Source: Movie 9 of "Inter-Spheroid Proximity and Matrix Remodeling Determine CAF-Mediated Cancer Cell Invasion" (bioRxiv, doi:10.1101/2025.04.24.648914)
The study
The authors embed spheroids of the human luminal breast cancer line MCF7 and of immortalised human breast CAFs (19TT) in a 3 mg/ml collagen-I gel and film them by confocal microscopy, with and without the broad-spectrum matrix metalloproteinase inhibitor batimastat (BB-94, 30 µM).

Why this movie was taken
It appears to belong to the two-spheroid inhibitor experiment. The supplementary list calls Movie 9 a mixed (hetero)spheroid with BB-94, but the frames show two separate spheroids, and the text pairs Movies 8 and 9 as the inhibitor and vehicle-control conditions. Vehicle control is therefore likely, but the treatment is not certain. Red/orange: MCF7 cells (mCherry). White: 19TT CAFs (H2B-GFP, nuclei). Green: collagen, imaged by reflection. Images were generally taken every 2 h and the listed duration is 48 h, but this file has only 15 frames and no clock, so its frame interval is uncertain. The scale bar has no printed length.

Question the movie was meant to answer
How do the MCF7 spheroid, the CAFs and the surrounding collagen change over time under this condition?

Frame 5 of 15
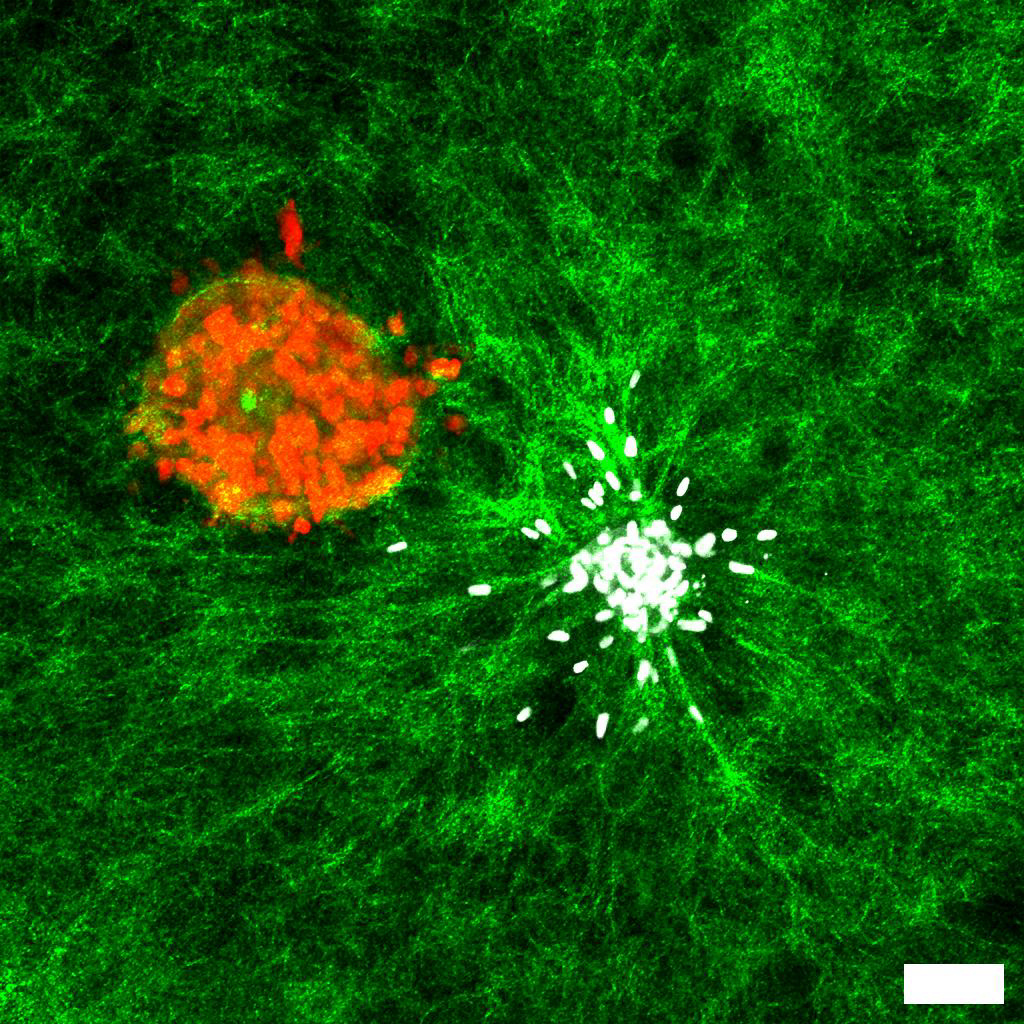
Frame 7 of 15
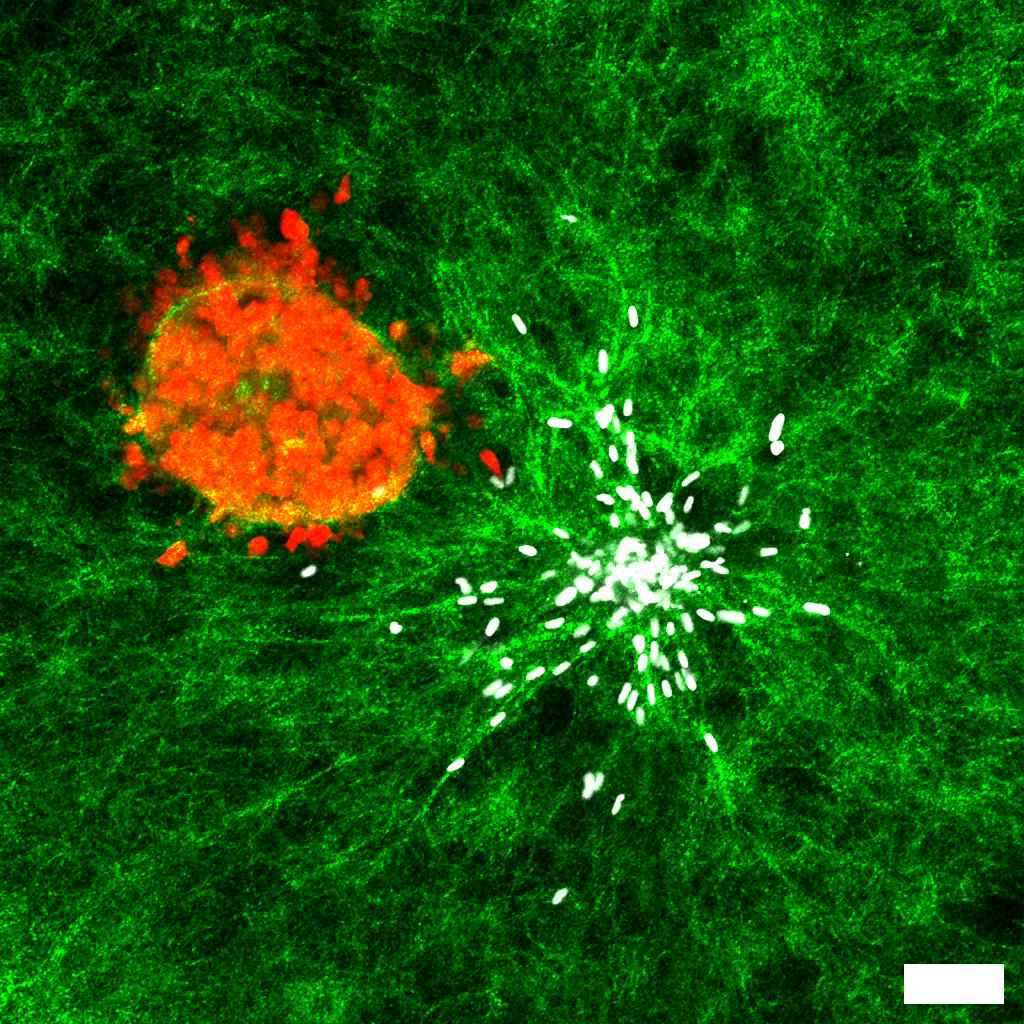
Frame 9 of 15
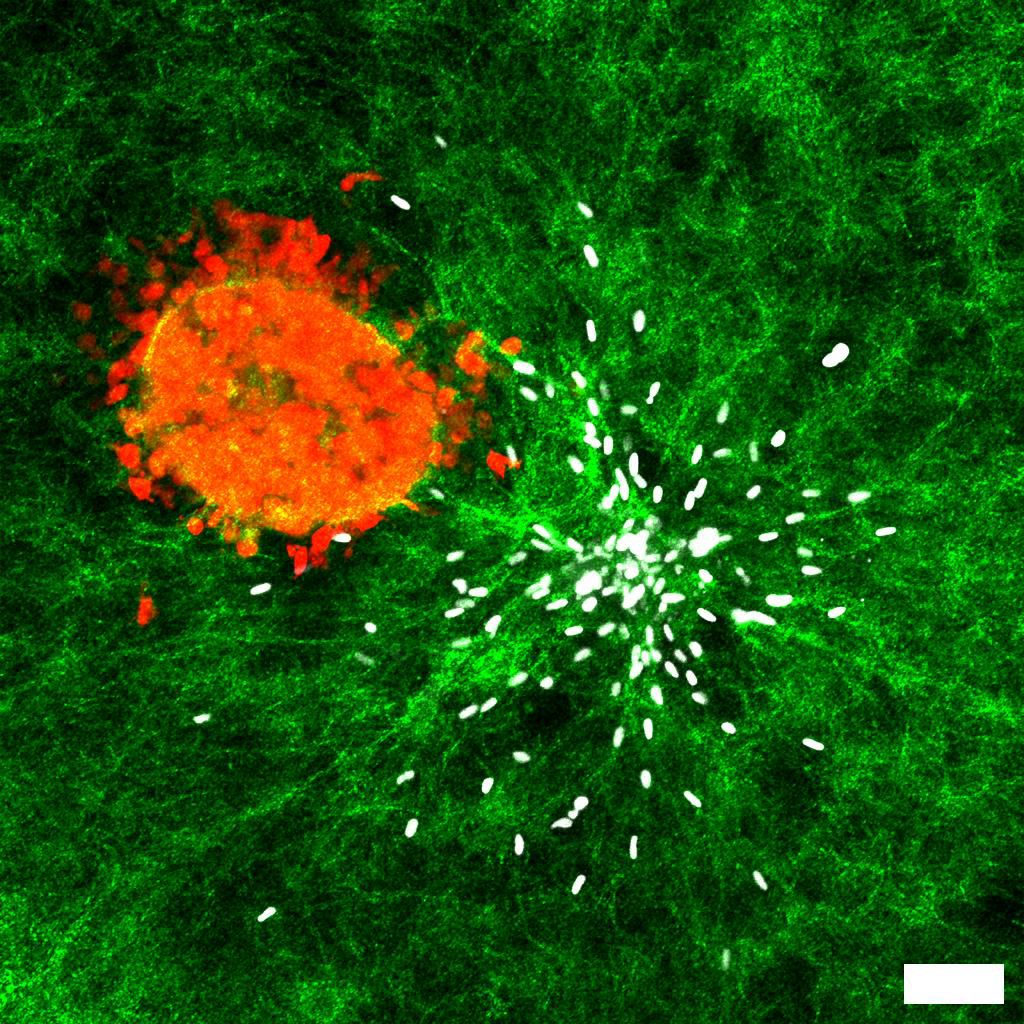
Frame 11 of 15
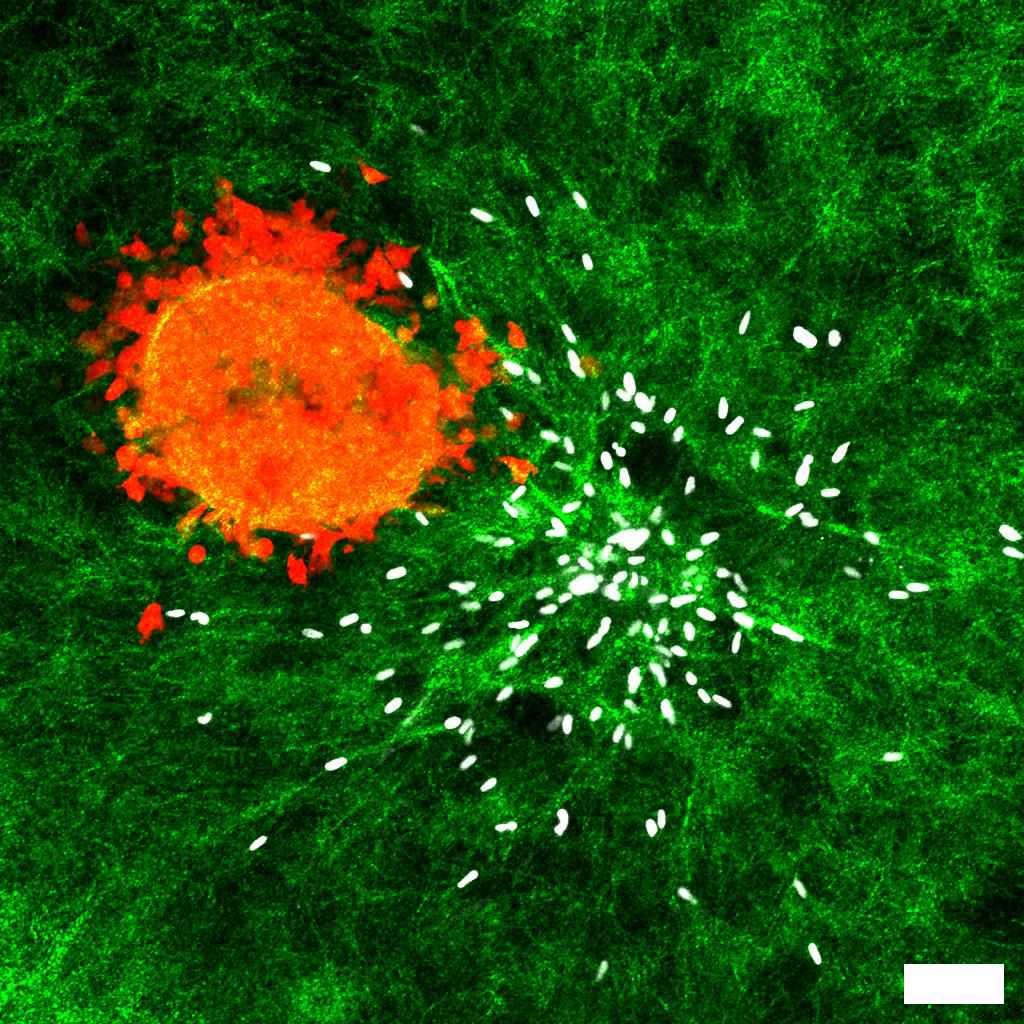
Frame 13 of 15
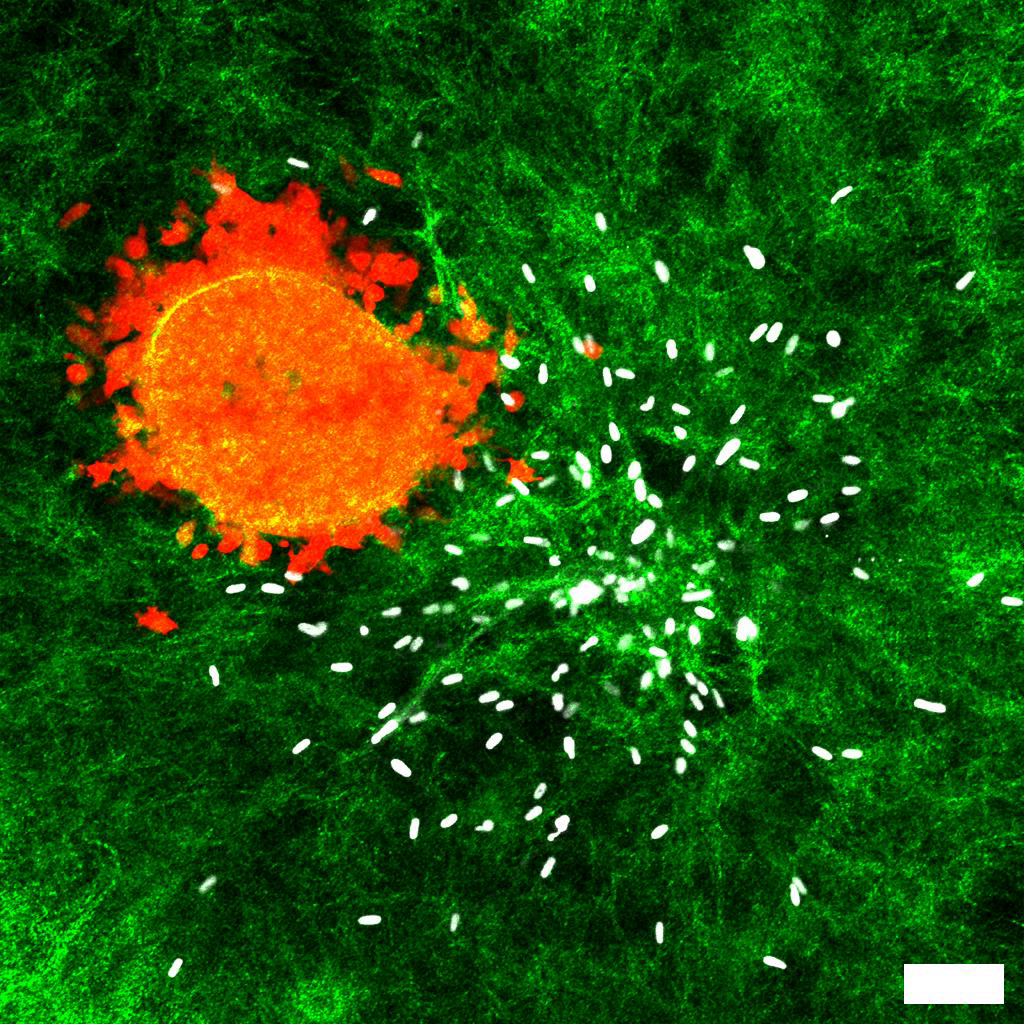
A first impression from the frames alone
Many CAFs disperse and repeatedly reorganise collagen while opening only small pockets. Frames show early radial bundles, later short shifting tracks, and wide nuclear dispersal with most mesh retained. Small dark pockets beside the core change or refill instead of becoming one cavity. Given the stated comparison with uninhibited films, this is more compatible with traction and MMP-independent migration than with the expected vehicle cavity. Inference: BB-94 may be present and movie conditions may be exchanged, but gel density, spacing and low replication also matter.

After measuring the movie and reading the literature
Fibroblasts spread without hollowing the gel: drug-treated movie
Fibroblasts pull collagen into spokes and scatter widely but leave only small dim patches instead of one large hole, because this movie is, by the paper's own Figure 5, the enzyme-inhibitor sample, and the paper already reports that effect.

Fibroblasts can pull collagen into cables or cut it away. What cannot be tested here comes first: no enzyme activity, cleaved collagen or force was recorded, so the mechanism is inferred. The reader's claim that pockets refill also fails: of two pockets tracked, neither clearly does. One deepens on a patch already dim at frame 1; the other opens at frames 9-10, drifts and partly shrinks.

The rest is there. CAF nuclear signal more than 100 um from the start rises from 0 to 0.85, and fibres become radial (0.10 to 0.49 by frame 6), then lose that order. Strongly depleted collagen near the CAFs never exceeds 422 um2, whereas Movie 8 has 23,867 um2 at frame 11. The contrast holds at four thresholds and two scales.

The suspicion that BB-94 was present is correct. Fig. 5A's BB94 column shows these spheroids; its 12, 24 and 48 h panels match frames 4, 6 and 11, and its vehicle column is Movie 8. The captions mislabel Movie 8 as BB-94 and Movie 9 as a heterospheroid.

A large cavity forms in 4 of 4 uninhibited movies opened and 0 of 2 with BB-94. Spacing is not the reason, since Movie 2, with a 464 um gap, reaches 124,158 um2; nor is a smaller CAF spheroid. Evidence against a clean split: Movie 6, also BB-94, gains dim area (3,211 to 8,399 um2) and is locally as dark as vehicle Movie 7. Fig. 3A's uninhibited spheroid has only small patches at 24 h. Radial alignment appears without the drug too. CAFs spread no further with BB-94 than without it. I therefore put MMP block as the main cause of the missing cavity at about 80%, and the BB-94 identity at 96%.

None of this is new: the abstract, sections 3.4-3.5 and Figs 4-5 report that BB-94 stops degradation while CAF migration and remodelling continue. Elsewhere, GM6001 cut degradation while migration along interfaces persisted, but it also reduced CAF gel contraction.

Notes for users of the data: the displayed pair differs in spacing, about 205-250 um against 86 um, and in this pair MCF7 area at frame 11 is not smaller with BB-94 (2.48- against 2.09-fold), which is weak beside Fig. 5B. The small pockets under BB-94 are unreported, but Fig. S3 shows bundles moving between planes, so one plane cannot say whether they are holes.

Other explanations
A. Vehicle sample without a cavity. For: text order 'Movie 8, 9'; Fig. 3A shows small pockets can occur uninhibited at 24 h. Against: Fig. 5A labels these frames BB94; 4 of 4 uninhibited movies hollow out. About 3%. 
B. Wider spacing. For: planar edge gap about 205-250 um here, 86 um in Movie 8, so the pair is not matched. Against: 1 of 1 wide-spaced uninhibited movie (Movie 2, 464 um) reaches 124,158 um2 of void by 48 h. Under 5% for the cavity; a live confounder for MCF7 growth. 
C. Gel texture or local density. Mesh looks coarser than Movie 8's; untested. About 15%. 
D. For the small pockets: fibres moving between planes. Fig. S3 shows bundles entering and leaving neighbouring 20 um planes within 4.5 h. About 50%; cannot be separated in one plane. 
E. For the small pockets: residual MMP or other proteolysis. Untested, about 15%.

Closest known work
Nearest: the source preprint 10.1101/2025.04.24.648914 (opened) - same movie, drug and conclusion; nothing of substance is left as new beyond the small persistent pockets, whose cause is untested. PMC10753497 (passages opened): tumour spheroids in collagen with GM6001; interface collagen degradation falls about 90% and guided migration persists, though reduced. Differs: melanoma cells along a cleft, no CAFs. PMC2816649 (passages opened): CAF remodelling needs actomyosin contractility, but GM6001 also inhibited gel contraction, which speaks against remodelling being fully MMP-independent. PMC7978280 (passages opened): BB-94 (2 uM) blocks gelatin degradation in pancreatic co-culture work; no 3D traction. PMC8074311 (abstract opening only): fibroblasts without MMP14 make a matrix-rich environment.

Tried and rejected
Vehicle identity: rejected by Fig. 5A. Spacing for the cavity: rejected by Movie 2. Too few CAFs: Movie 9's starting CAF core is 11,083 um2, Movie 8's 5,020. Repeated or spliced frames: none, frame-to-frame green correlation 0.61-0.74. Fading: median reflection 65 to 71. Refilling of every pocket: not supported. A check's Movie 7 row missed the scale bar and counted it as CAF; re-run in a check (0 to 35,343 um2; nuclear signal over 100 um 0.03 to 0.78). 
Against the paper's wider claim, in this pair only: MCF7 red area at f11 is 2.48-fold in Movie 9 and 2.09-fold in Movie 8, so BB-94 growth is not smaller at the frame labelled 48 h; later Movie 8 overtakes (3.65-fold at f16, against 2.96 at f15). Colour thresholds and single views make this weak beside Fig. 5B. 
Dispersal is not greater than uninhibited: 0.71 at f11 against 0.88 in Movie 8; Movie 6 0.52 against Movie 7 0.78 at 24 h. 
Frame interval: Fig. 5A puts f4 at 12 h and f11 at 48 h, so spacing may be irregular and the file may run past 48 h.

